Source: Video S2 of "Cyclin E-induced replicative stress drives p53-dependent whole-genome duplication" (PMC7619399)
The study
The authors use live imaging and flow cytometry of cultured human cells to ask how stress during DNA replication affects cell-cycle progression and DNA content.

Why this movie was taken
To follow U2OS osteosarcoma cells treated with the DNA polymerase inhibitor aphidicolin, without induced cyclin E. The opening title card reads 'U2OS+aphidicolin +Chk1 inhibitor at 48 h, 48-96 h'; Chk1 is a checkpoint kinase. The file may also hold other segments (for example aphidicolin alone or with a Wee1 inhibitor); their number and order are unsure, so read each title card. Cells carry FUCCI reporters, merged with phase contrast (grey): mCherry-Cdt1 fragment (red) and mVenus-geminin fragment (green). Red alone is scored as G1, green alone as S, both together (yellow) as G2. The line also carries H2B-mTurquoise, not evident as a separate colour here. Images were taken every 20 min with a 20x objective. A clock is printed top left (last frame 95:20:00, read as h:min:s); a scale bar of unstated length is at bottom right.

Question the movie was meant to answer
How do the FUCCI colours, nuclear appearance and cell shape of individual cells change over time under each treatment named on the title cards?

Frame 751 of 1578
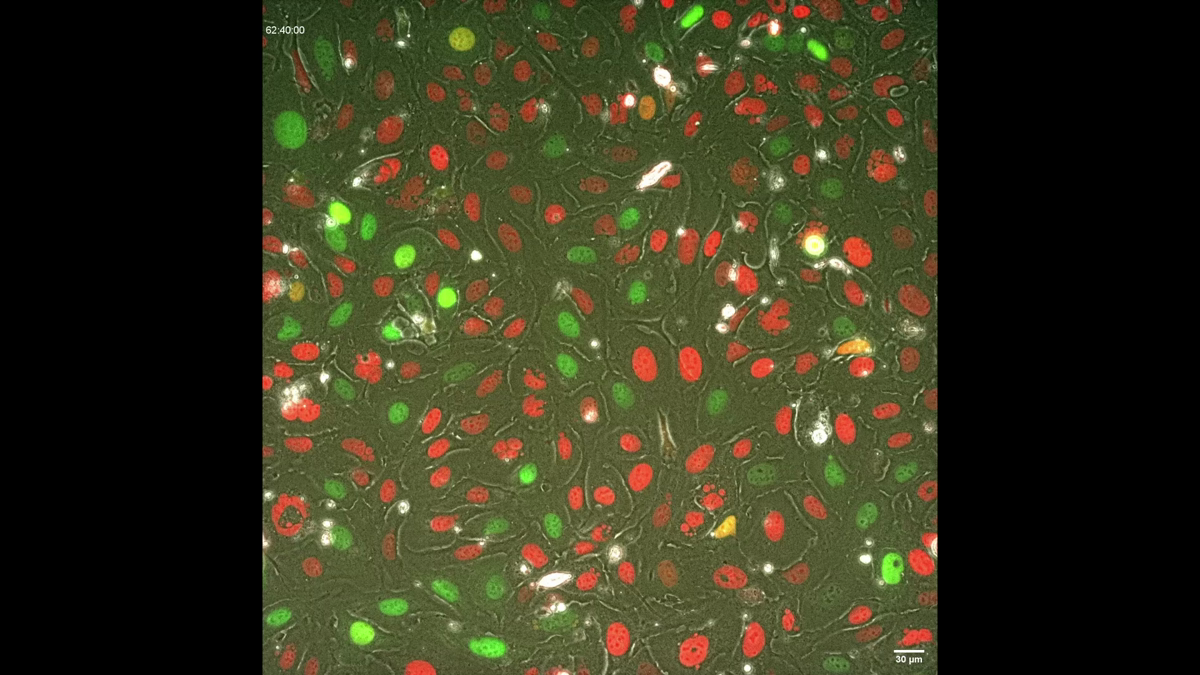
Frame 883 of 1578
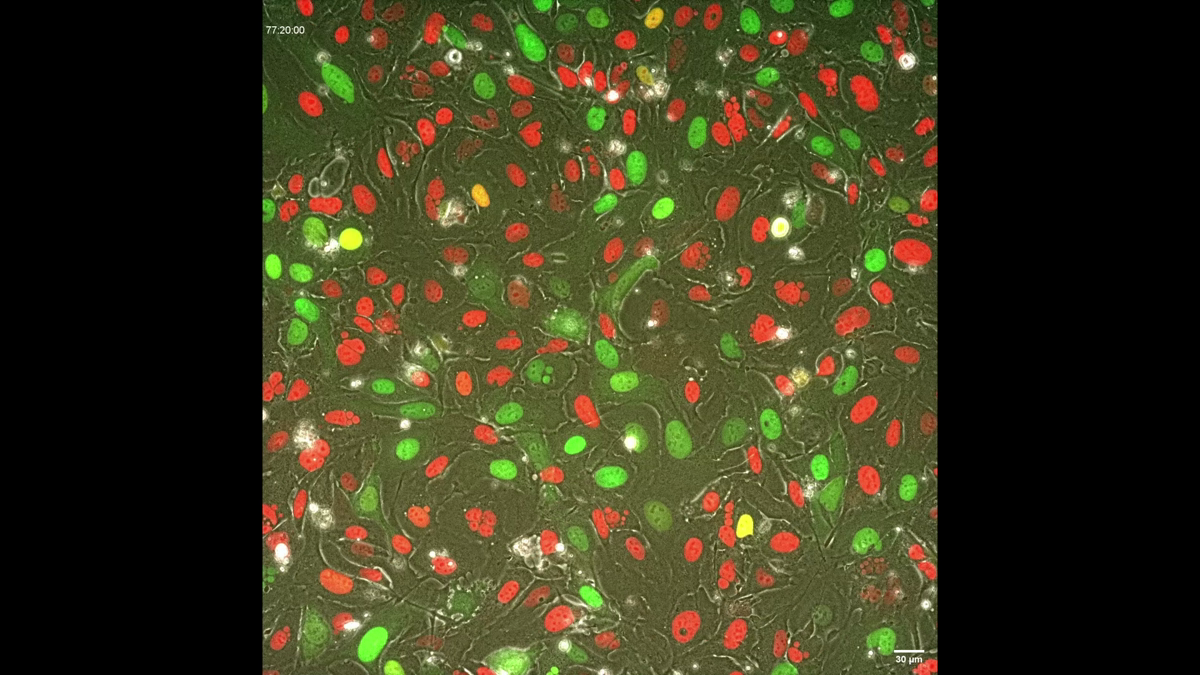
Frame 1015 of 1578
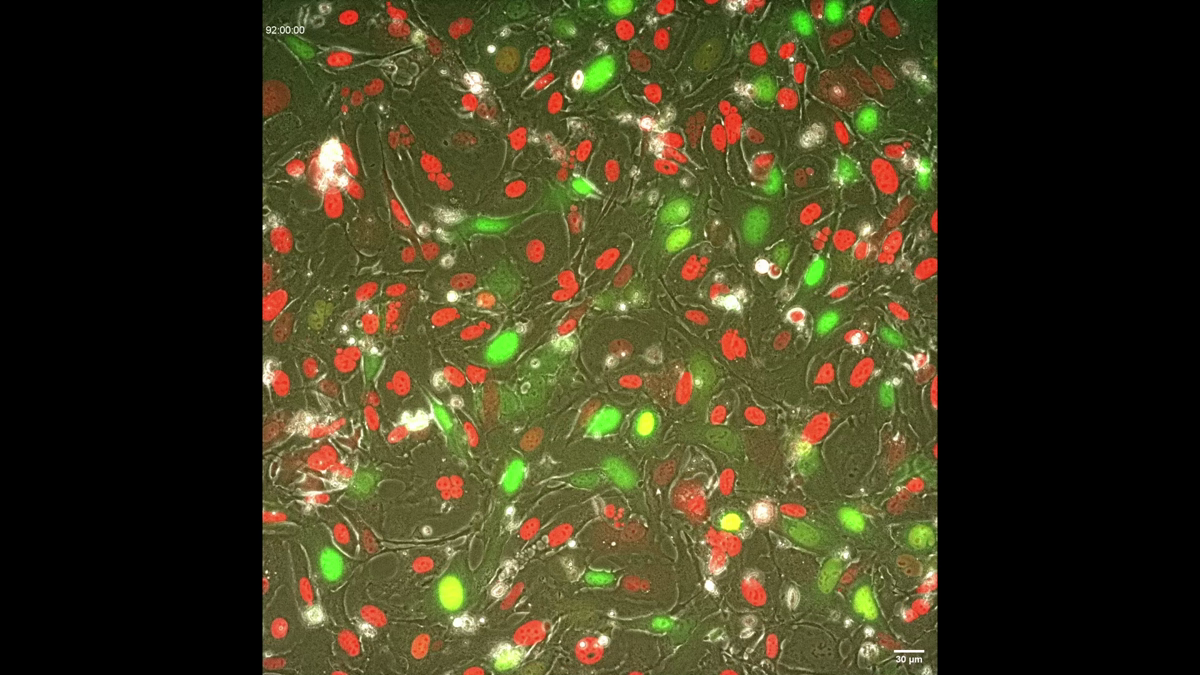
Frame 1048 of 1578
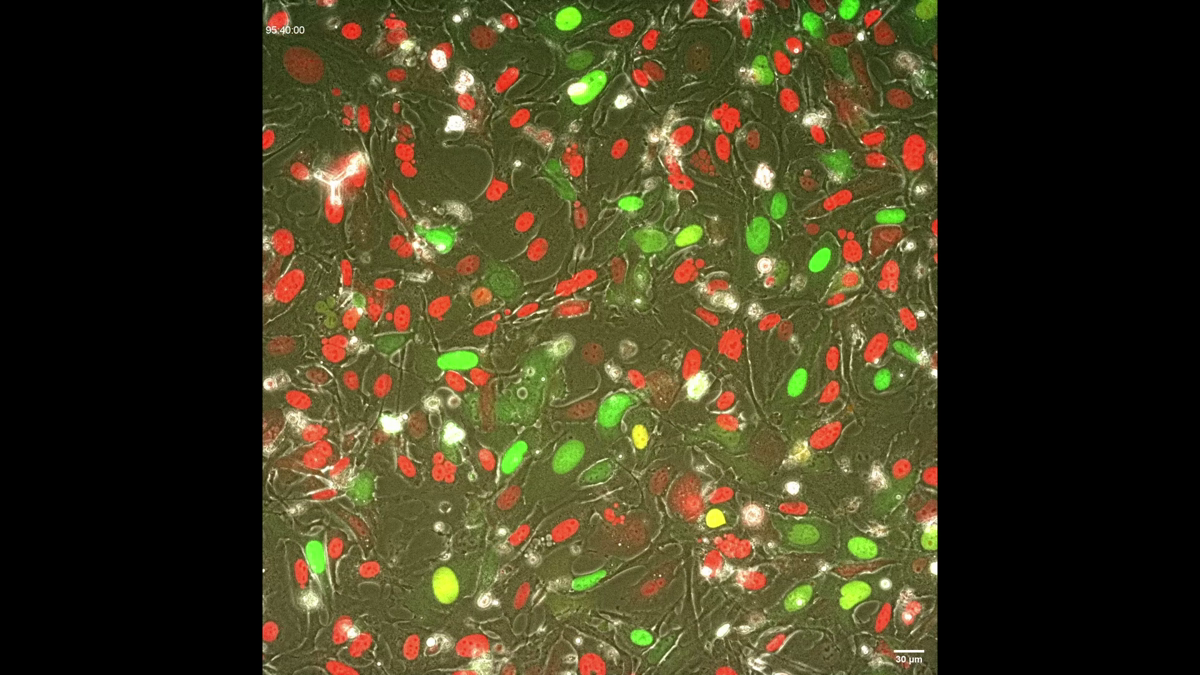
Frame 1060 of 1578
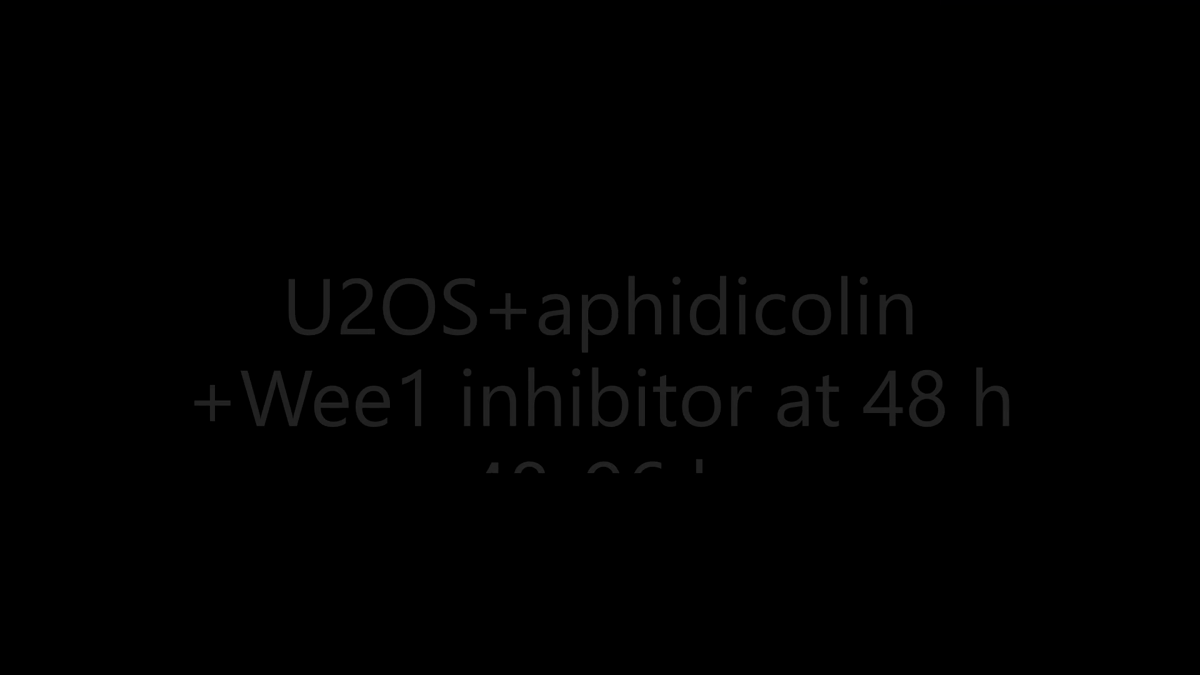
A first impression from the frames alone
Re-entering cells pause under Chk1 inhibition but some go on to mitosis under Wee1 inhibition. Seen: under the Chk1 inhibitor many cells become geminin-positive again and some regain Cdt1, yet no second wave of rounding appears in about 30 h. Under the Wee1 inhibitor fewer re-enter, but individual cells that do so round again, for example by 74:00. Known: both kinases restrain CDK1, Wee1 directly and Chk1 upstream. Inference: the first G2-like arrest depends on Chk1, but the second may be held by a Chk1-independent brake that still needs Wee1, such as p38/MK2, or by p53-p21. Loss of inhibitor activity over time is an equally serious explanation.

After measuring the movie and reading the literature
Second-cycle cells round under Wee1, rarely Chk1, inhibition
In two fields of cancer cells kept on a replication poison, 7 of 17 followed late cells clearly rounded as if for mitosis under a Wee1 blocker, but only 1 of 53 did under a Chk1 blocker, where at least 9 instead returned to a G1-like colour without rounding; the cause is untested.

What cannot be tested comes first: whether the Chk1 drug had worn off, what CDK1 phosphorylation was, and how much DNA the cells held. There is one field per drug and no replicate in the five other movies.

Adding either inhibitor at 48 h to aphidicolin-treated U2OS cells empties most geminin-positive nuclei. Under the Chk1 inhibitor the field then refills with green nuclei, from 21 at 57 h to 62 at 78 h, with no comparable second wave of rounding. Under the Wee1 inhibitor green nuclei stay rare.

I followed all 53 green nuclei present at 72 h under the Chk1 inhibitor. One rounds convincingly, about 24 h after turning green; two bleb and die. At least nine pass from green through yellow to red with one intact nucleus and no rounding, resembling the paper's mitotic bypass; three of those nine have uncertain or unseen mitotic ancestry. The remaining 41 stay green, fade or are lost. A red history is visible by eye in most, but automatic scoring confirmed only 5 of 53.

Under the Wee1 inhibitor, 7 of 17 late green or yellow nuclei clearly round, about 7-9 h after geminin appears in the few that can be dated. One turns red without rounding, and some rounders soon fragment, so a few may be dying. The two groups were chosen differently: the 72 h Chk1 cohort favours long-lived green cells. The counts are therefore not a rate comparison.

Two parts of the first reading change. Late mitoses do occur under the Chk1 inhibitor, but three trace to cells green since 48 h, so are delayed first mitoses. And most re-entering Chk1-inhibited cells are green, which the paper scores as S phase, not a second G2.

The best account, untested, is slow S phase in aphidicolin with 50 nM AZD7762 too weak or too decayed to force mitosis, while 1 uM MK-1775 acts on CDK1 directly. Against it, the first wave cleared green-only cells within hours, and several Wee1-inhibited re-entrants were yellow. Drug decay, p21 or another brake may have changed between 48 and 72 h; nothing requires p38/MK2.

The source says both inhibitors greatly reduce bypass. The passages, supplementary legends and Fig S3 I read do not treat the second cycle; main Fig 3B could not be seen. The nearest other paper I opened, PMC5355238, shows the two inhibitors differ in S phase after short treatments. What is left is a small, single-field case: bypass-like exits recurring under a Chk1 inhibitor.

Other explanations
1. AZD7762 activity declined (about 0.45, overlaps with the favoured account). For: green-only cells cleared early but not late; bypass-like exits return. Against: no target data; 3 delayed first mitoses at 63-71 h show entry is still possible. Test needed (fresh drug at 75 h) cannot be run here.
2. Chk1-independent, Wee1-dependent second brake such as p38/MK2 (about 0.15). For: 7 of 17 Wee1i cells round. Against: most Chk1i cells are not yellow; nothing in the pixels requires it.
3. p53-p21 built up after a damaging first mitosis (about 0.3, contributory). For: 9 of 53 bypass-like exits; source paper shows p21 up in aphidicolin and needed for bypass. Against: Wee1i cells also had a damaging first mitosis yet 7 of 17 round. p21 is not visible.
4. Selection/survivor and cohort-timing bias (about 0.3, contributory). For: few Wee1i re-entrants, much death, different seeding.
5. Some Wee1i rounding is death rather than mitosis (about 0.15 for the whole contrast). For: rows 2 and 8 round then shrink or fragment within about 1-1.5 h, row 7 blebs; no separate H2B channel. Against: rows 0, 1 and 13 reflatten or exit red.
6. Tracking error (about 0.1 for the whole contrast). Swaps are common, but the late green totals and lack of a second rounding wave do not rely on tracks.

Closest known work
PMC7619399 (opened by passages; source and nearest): same cells, drugs and movie; reports that both inhibitors greatly reduce bypass. Left as new: what followed cells do after re-entering in the inhibitor.
PMC5355238 (opened by passages; nearest other paper): U2OS and other cells, Wee1 and Chk1 inhibitors regulate S-phase CDK activity differently. Same: the two are not equivalent in S phase. Differs: mostly 3 h treatments, no aphidicolin, no lineage tracking. It cites Aarts 2012 (not opened) for forced mitosis of S-phase cells by Wee1 inhibition.
Not opened, abstract openings only: PMC3517755 (unique functions of CHK1 and WEE1), PMC4279392 (concentration-dependent inhibitor effects), PMC4741697 (Wee1 inhibitors, premature mitosis from S), PMC12871375 (high p21 gives G2 exit, insufficient p21 gives mitosis and slippage).

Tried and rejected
First segmentation gave no output and was rewritten. Raw round-object onsets were rejected as mitosis counts because debris dominates late, above all under Wee1i. In a check, two Chk1i and two Wee1i backtracks jumped to neighbours; they were reseeded. The a check backtrack of the 85.3 h Chk1i mitosis swapped cells near 76 h and was replaced by a check row 35. Automatic red history (5 of 53 Chk1i, 4 of 16 Wee1i) and green-hours were too lossy for a rate, so no hazard ratio is given. 'No rounding at all under Chk1i' was rejected. Focus blur near 92 h and shifting display background between segments prevent intensity comparison across drugs.

